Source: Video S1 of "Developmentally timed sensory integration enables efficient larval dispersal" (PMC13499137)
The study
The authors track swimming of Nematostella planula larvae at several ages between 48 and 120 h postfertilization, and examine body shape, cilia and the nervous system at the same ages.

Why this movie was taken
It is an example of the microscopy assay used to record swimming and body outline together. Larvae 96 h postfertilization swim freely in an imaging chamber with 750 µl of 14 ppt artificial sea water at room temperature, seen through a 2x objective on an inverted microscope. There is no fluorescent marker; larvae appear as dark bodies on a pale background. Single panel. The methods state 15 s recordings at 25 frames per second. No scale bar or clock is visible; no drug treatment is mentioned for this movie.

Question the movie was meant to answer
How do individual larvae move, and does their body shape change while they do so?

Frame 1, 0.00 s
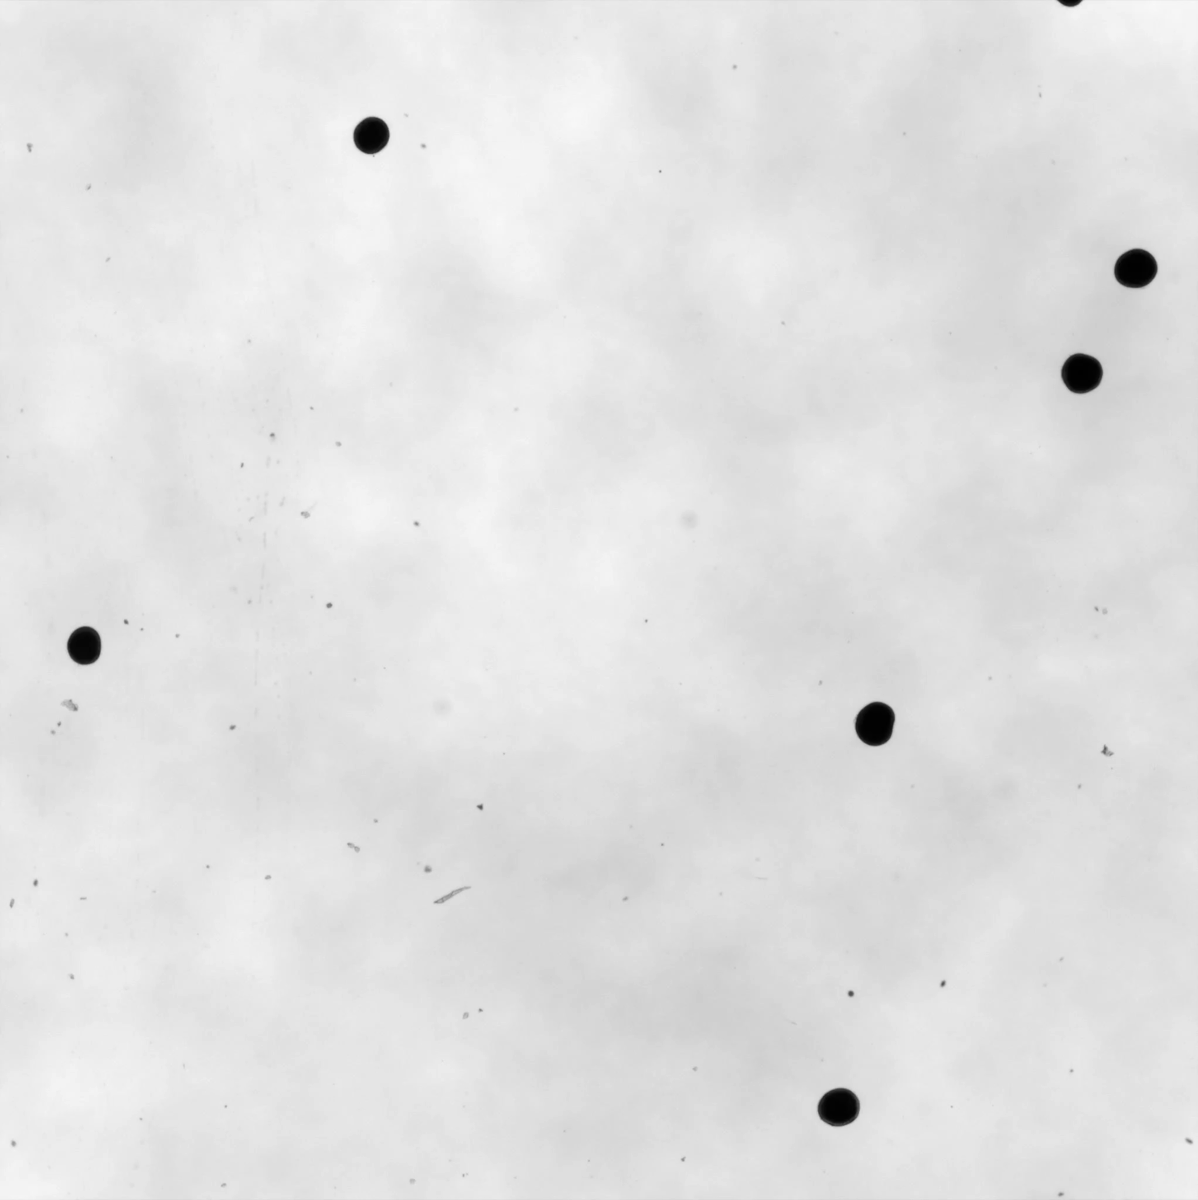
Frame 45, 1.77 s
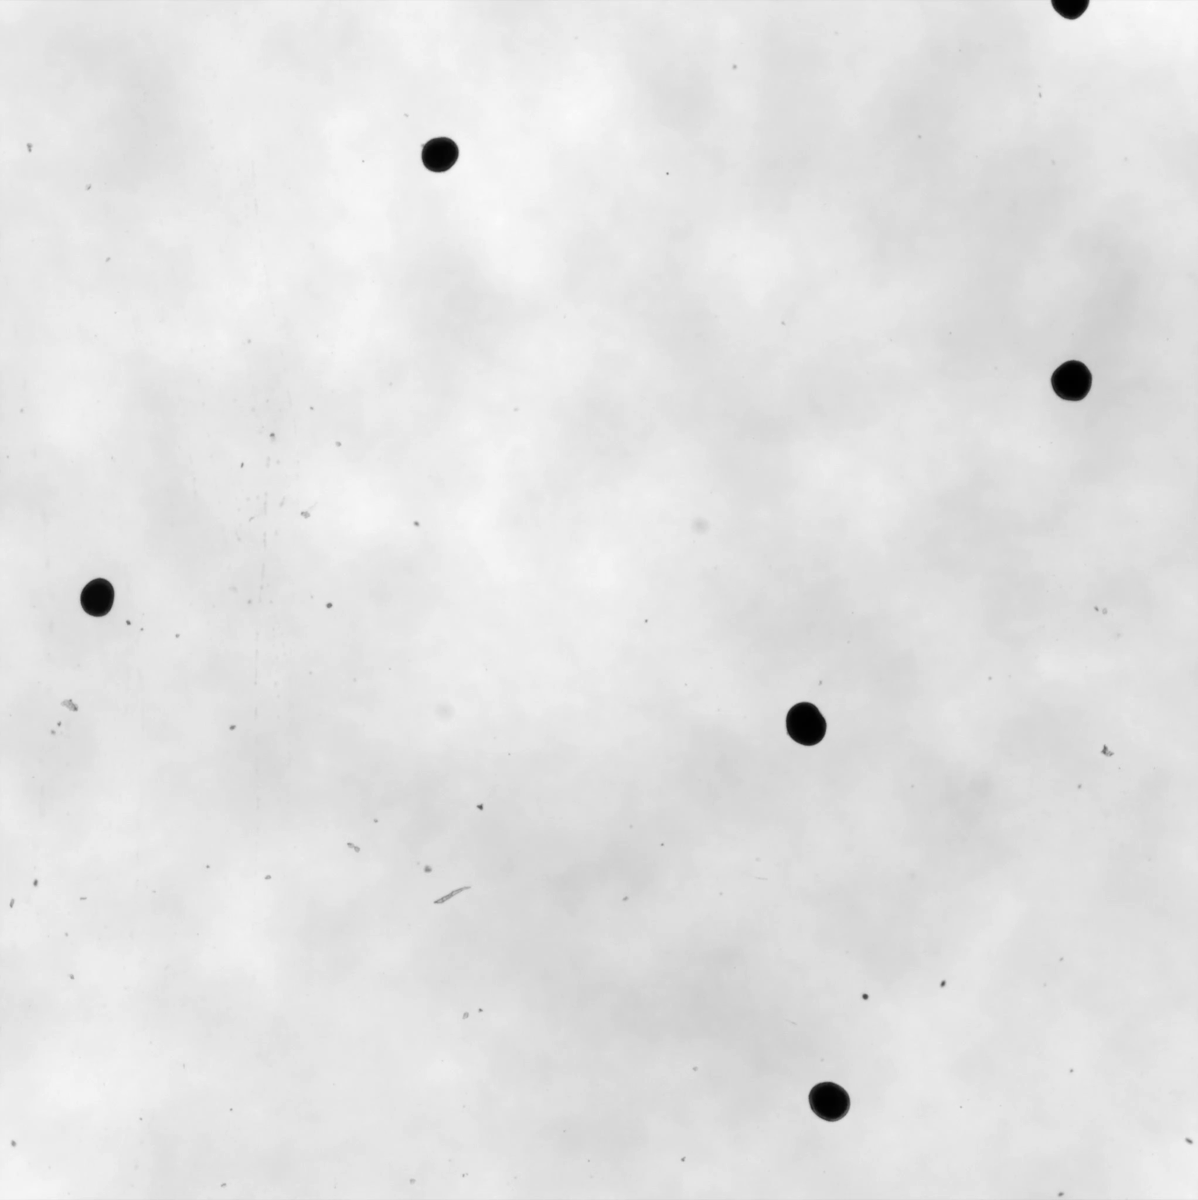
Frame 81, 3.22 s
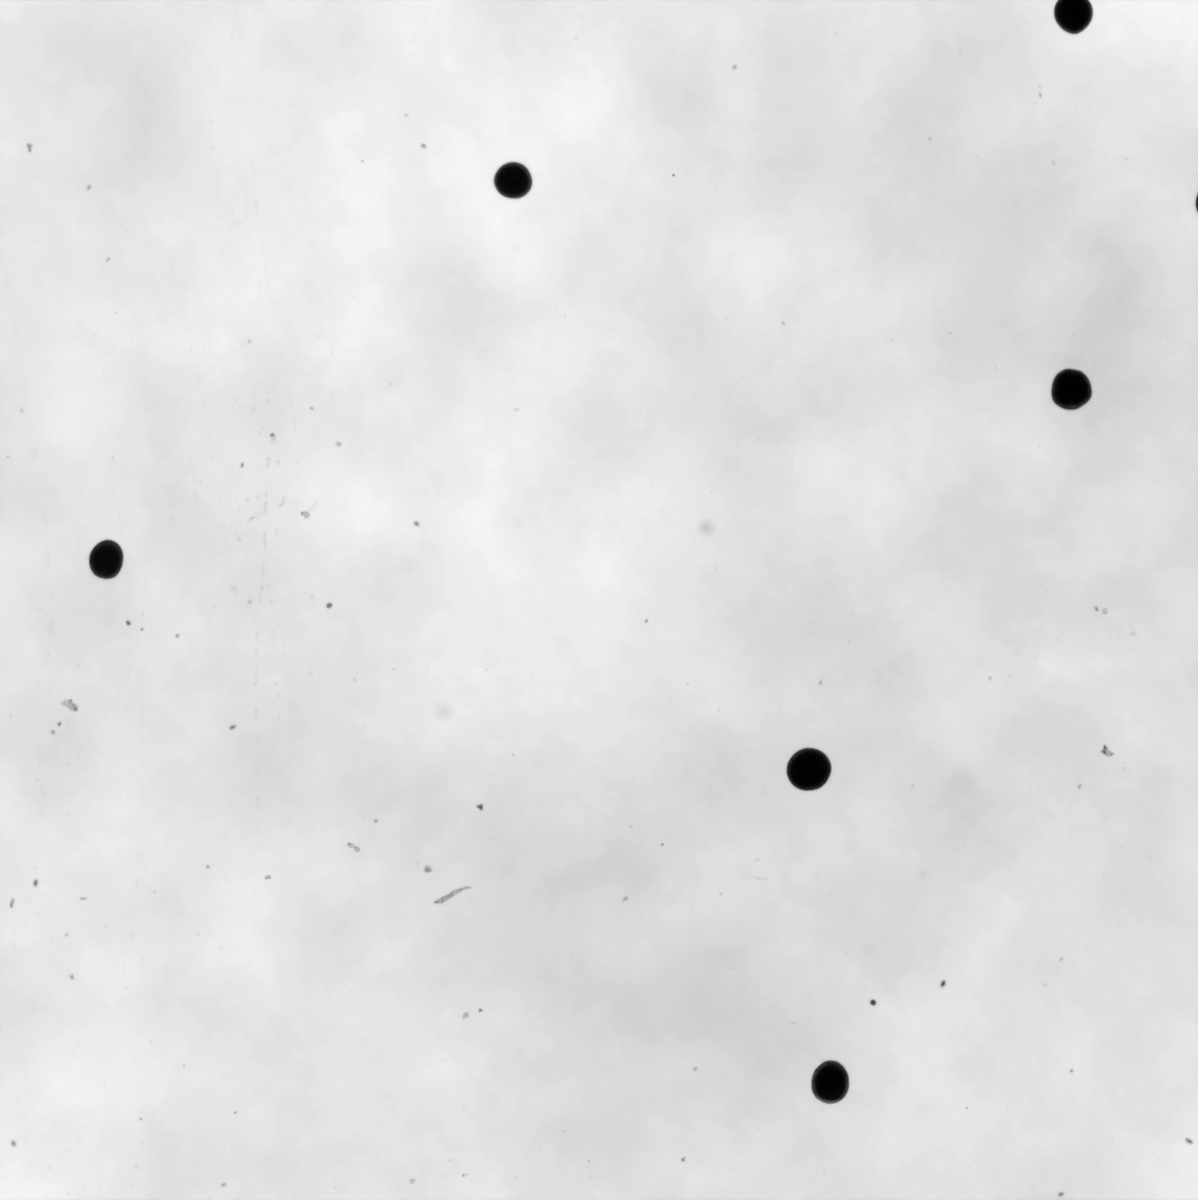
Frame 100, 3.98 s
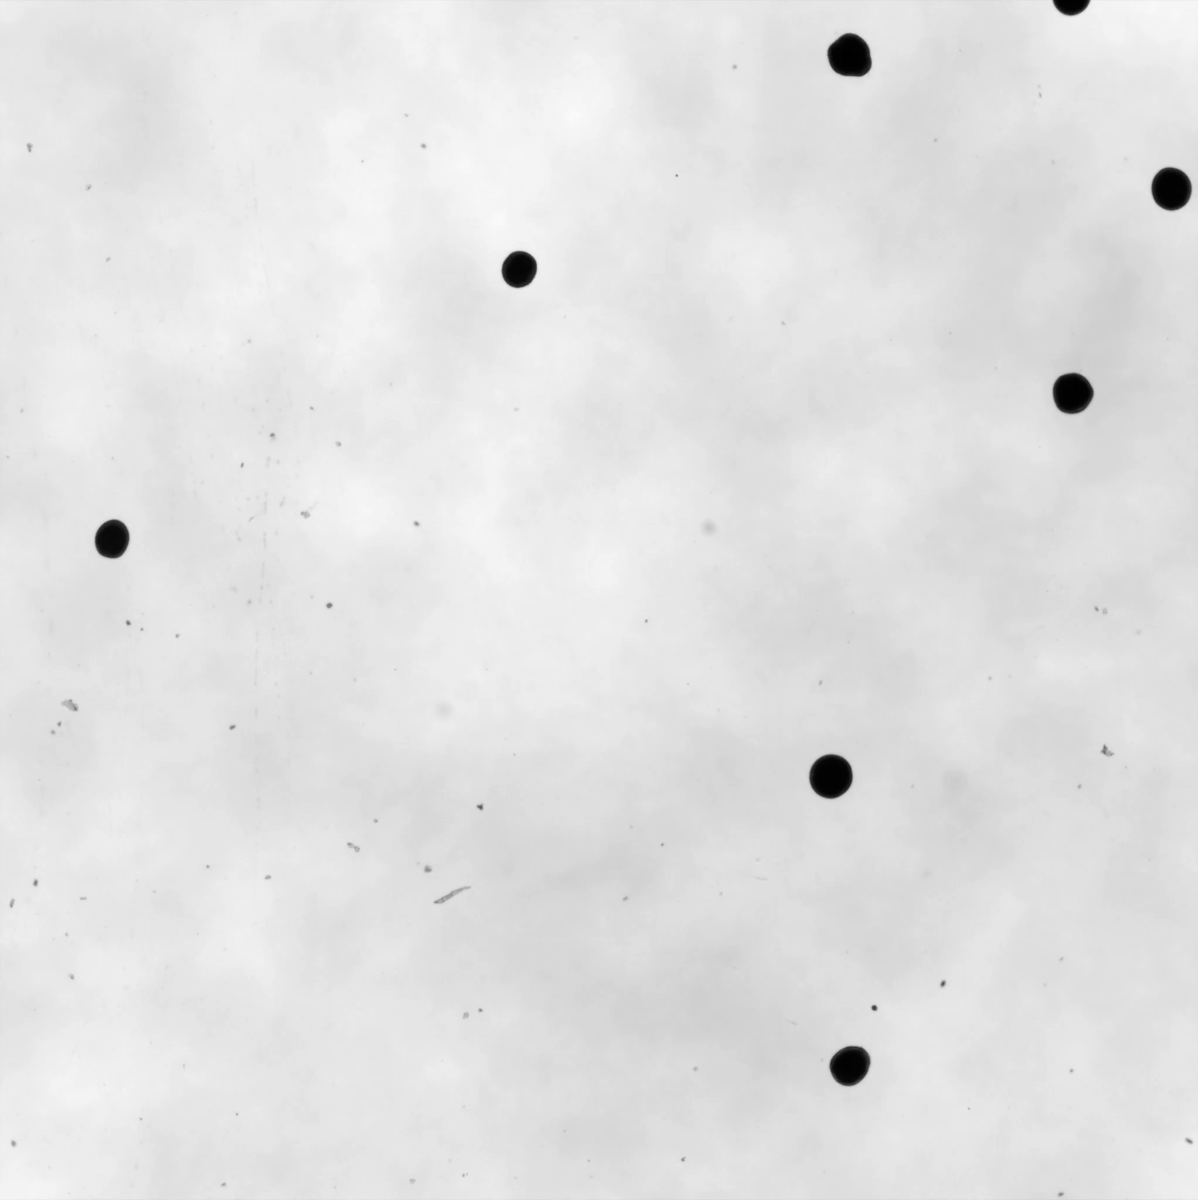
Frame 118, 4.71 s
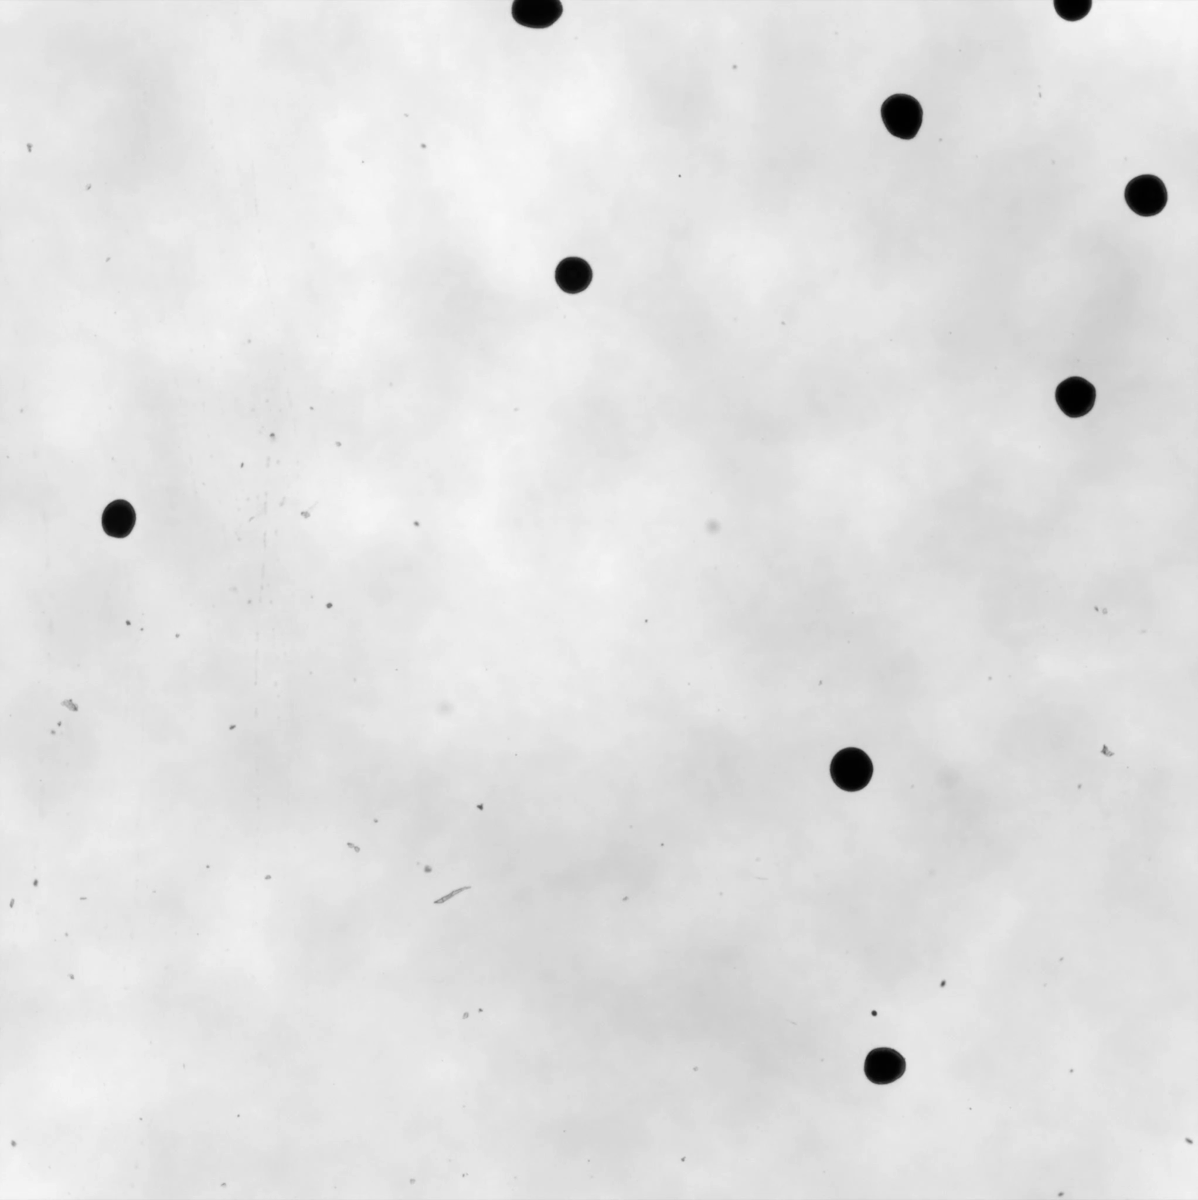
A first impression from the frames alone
Nearly all curved paths bend the same way, from fast loops to slow creeping circles. Seen: read by eye from the contact sheets, at least seven paths bend counterclockwise as displayed. They include the 1.7 s loops of the fastest larva, the roughly 10 s circle of the once-indented larva, the tiny creeping arc of the slowest larva, the climber's bend, the elongated larva's arcs and the U-turns of round larvae. The notes report a constant turning sense only for the fastest animal. Exceptions are the lowest larva before about 7.5 s, the irregular larva's weak overall bend and the defocused elongated larva. Inference: a common chirality of ciliary beating, or chiral swimming beside one chamber surface, could bias turning across the group. A helix seen from the side should bend both ways, so such a consistent sign is not a trivial projection effect. Absolute handedness is unknown because the image may be mirrored.

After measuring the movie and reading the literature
Most sea anemone larvae circle the same way
In one 15-second film, 7 of about 10 young sea anemone larvae turn only counterclockwise on screen, 2 bend weakly clockwise and 1 turns clockwise for about seven seconds before changing over, so the shared direction is a tendency in this film whose cause is untested.

What is missing comes first: there is no second independent recording, no known image orientation, no height of each larva and no view of the cilia. The cause of the shared turning is therefore untested, and the claim covers the larvae in this film only.

A planula is driven by cilia over its whole surface and commonly swims along a helix. I tracked every larva and summed signed changes of heading. Seven of about ten animals turn only counterclockwise on screen, by about 80 to 2,500 degrees. One, the lowest larva, turns clockwise for about 7 s, passes smoothly through straight swimming, then turns counterclockwise by 360 degrees. Two, the irregular larva and the defocused one, bend weakly clockwise. The number of animals is itself inferred, since some tracks may be re-entries. Leaving out all exceptions the sign test gives p = 0.016; counting every animal, 7 of 10, it gives p = 0.34. A synthetic wavy path shows no bias and a mirrored track flips sign. The observation holds as a tendency; a population rule does not follow.

A rotating flow is unlikely, because 17 drifting specks are slow and turn both ways. Crowding is not needed: isolated larvae circle.

My best guess is chiral helical swimming by larvae sharing a tilt or a surface. In 5 of 9 tracks the outline rotates by about as much as the heading, but in 4 of 9 it does not, and in the irregular larva the two have opposite signs. That larva's rear features sweep counterclockwise while its left flank favours clockwise. Its wobble (0.60 Hz) matches the looping larva's speed cycle (0.61 Hz), yet other measures in the same two animals peak at 0.26 Hz, and the looping larva's outline turns more slowly, at 0.34 Hz. Twelve of 13 tracks share edge sharpness, which fits one layer without proving it. The reversing larva would have to tip over, and this was not seen. The first reader's argument against projection is too strong, because a helix seen along its axis bends one way.

The paper describes swirls, circles and helical swimming and warns about turning in the vertical plane; I found no signed turning. Figures S1, S3 and S4 were viewed; S4 has loops without time direction. Main Figures 3 and 4 were unavailable. The nearest work I opened reports spiral swimming in this species; chiral cilia giving helices and surfaces setting circling sense in bacteria are known. What is left as new is a count in one film. The authors' recordings of 84 larvae at 96 h could test it directly.

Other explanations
1. Chance among about 10 animals: about 30%. For: p = 0.34 with all animals counted, 0.016 only when every exception is left out. Against: all five animals with more than 120 deg of one-signed turning are CCW (tracks 0, 2, 4, 6 and the visitors); many turns of one animal are not replication.
2. Individual body asymmetry without common handedness: about 13%. For: larva 5 is irregular and reverses, outlines co-rotate in 5 of 9 tracks. Against: smooth round larvae also turn CCW.
3. Neighbours, crowding or edge: about 3%. Larva 4 circles apart from others; larva 5 was more than 400 px from any other at the switch, but near the frame edge, and the chamber wall is not visible.
4. Rotating flow: about 2%. 17 drifting specks at 1-10 px/s, mostly rightward, 7 CCW and 10 CW, median -13 deg. Their depth is unknown.
5. Tracking artefact: under 2%; mirror and sine controls behave. A mirrored image would reverse all signs but not the sharing.

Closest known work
Nearest: PMC11019245 (opened by keyword): Nematostella larvae swim with a 'spiral motion', often switch directions, and swim along the bottom. Same species and spiral swimming; no turning sense in the passages found. Left as new: a count of signed turning, 7 of about 10 CCW on screen in one film, and one animal changing sense.
PMC13499137 (source, opened): same film, loops and swirls, no sign found.
PMC8187229 (opened by keyword): simulated ciliated spheres, chiral metachronal pattern gives spin and helices. Mechanism only.
PMC4438609 (opened by keyword): E. coli circle CW near a solid wall, CCW near a liquid-air interface. Same idea, different propulsion.
PMC13245902 (opened by keyword): Acropora planulae rotate and leave helical tracks; no handedness found.
PMC9481973 (opened by keyword): Nematostella apical organ; nothing on turning sense found.
Starfish embryos and Volvox spinning at surfaces were searched for and not returned; leads from memory only.

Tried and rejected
Mmc2 as an independent repeat: same recording. Rotating flow: specks turn both ways. A fixed sign per animal: refuted by larva 5. Depth as predictor of turning sense: one defocused animal, 27 frames, and larva 5 changes without a focus change. Outline rotation as general proof of rigid turning: agrees in 5 of 9 tracks only. Coarse-lag outline rotation lost many frames of larva 0, replaced by a two-frame lag, still an underestimate or a real mismatch. Frequency match: only in one of two measures per animal. Handedness from published tracks: no time direction.

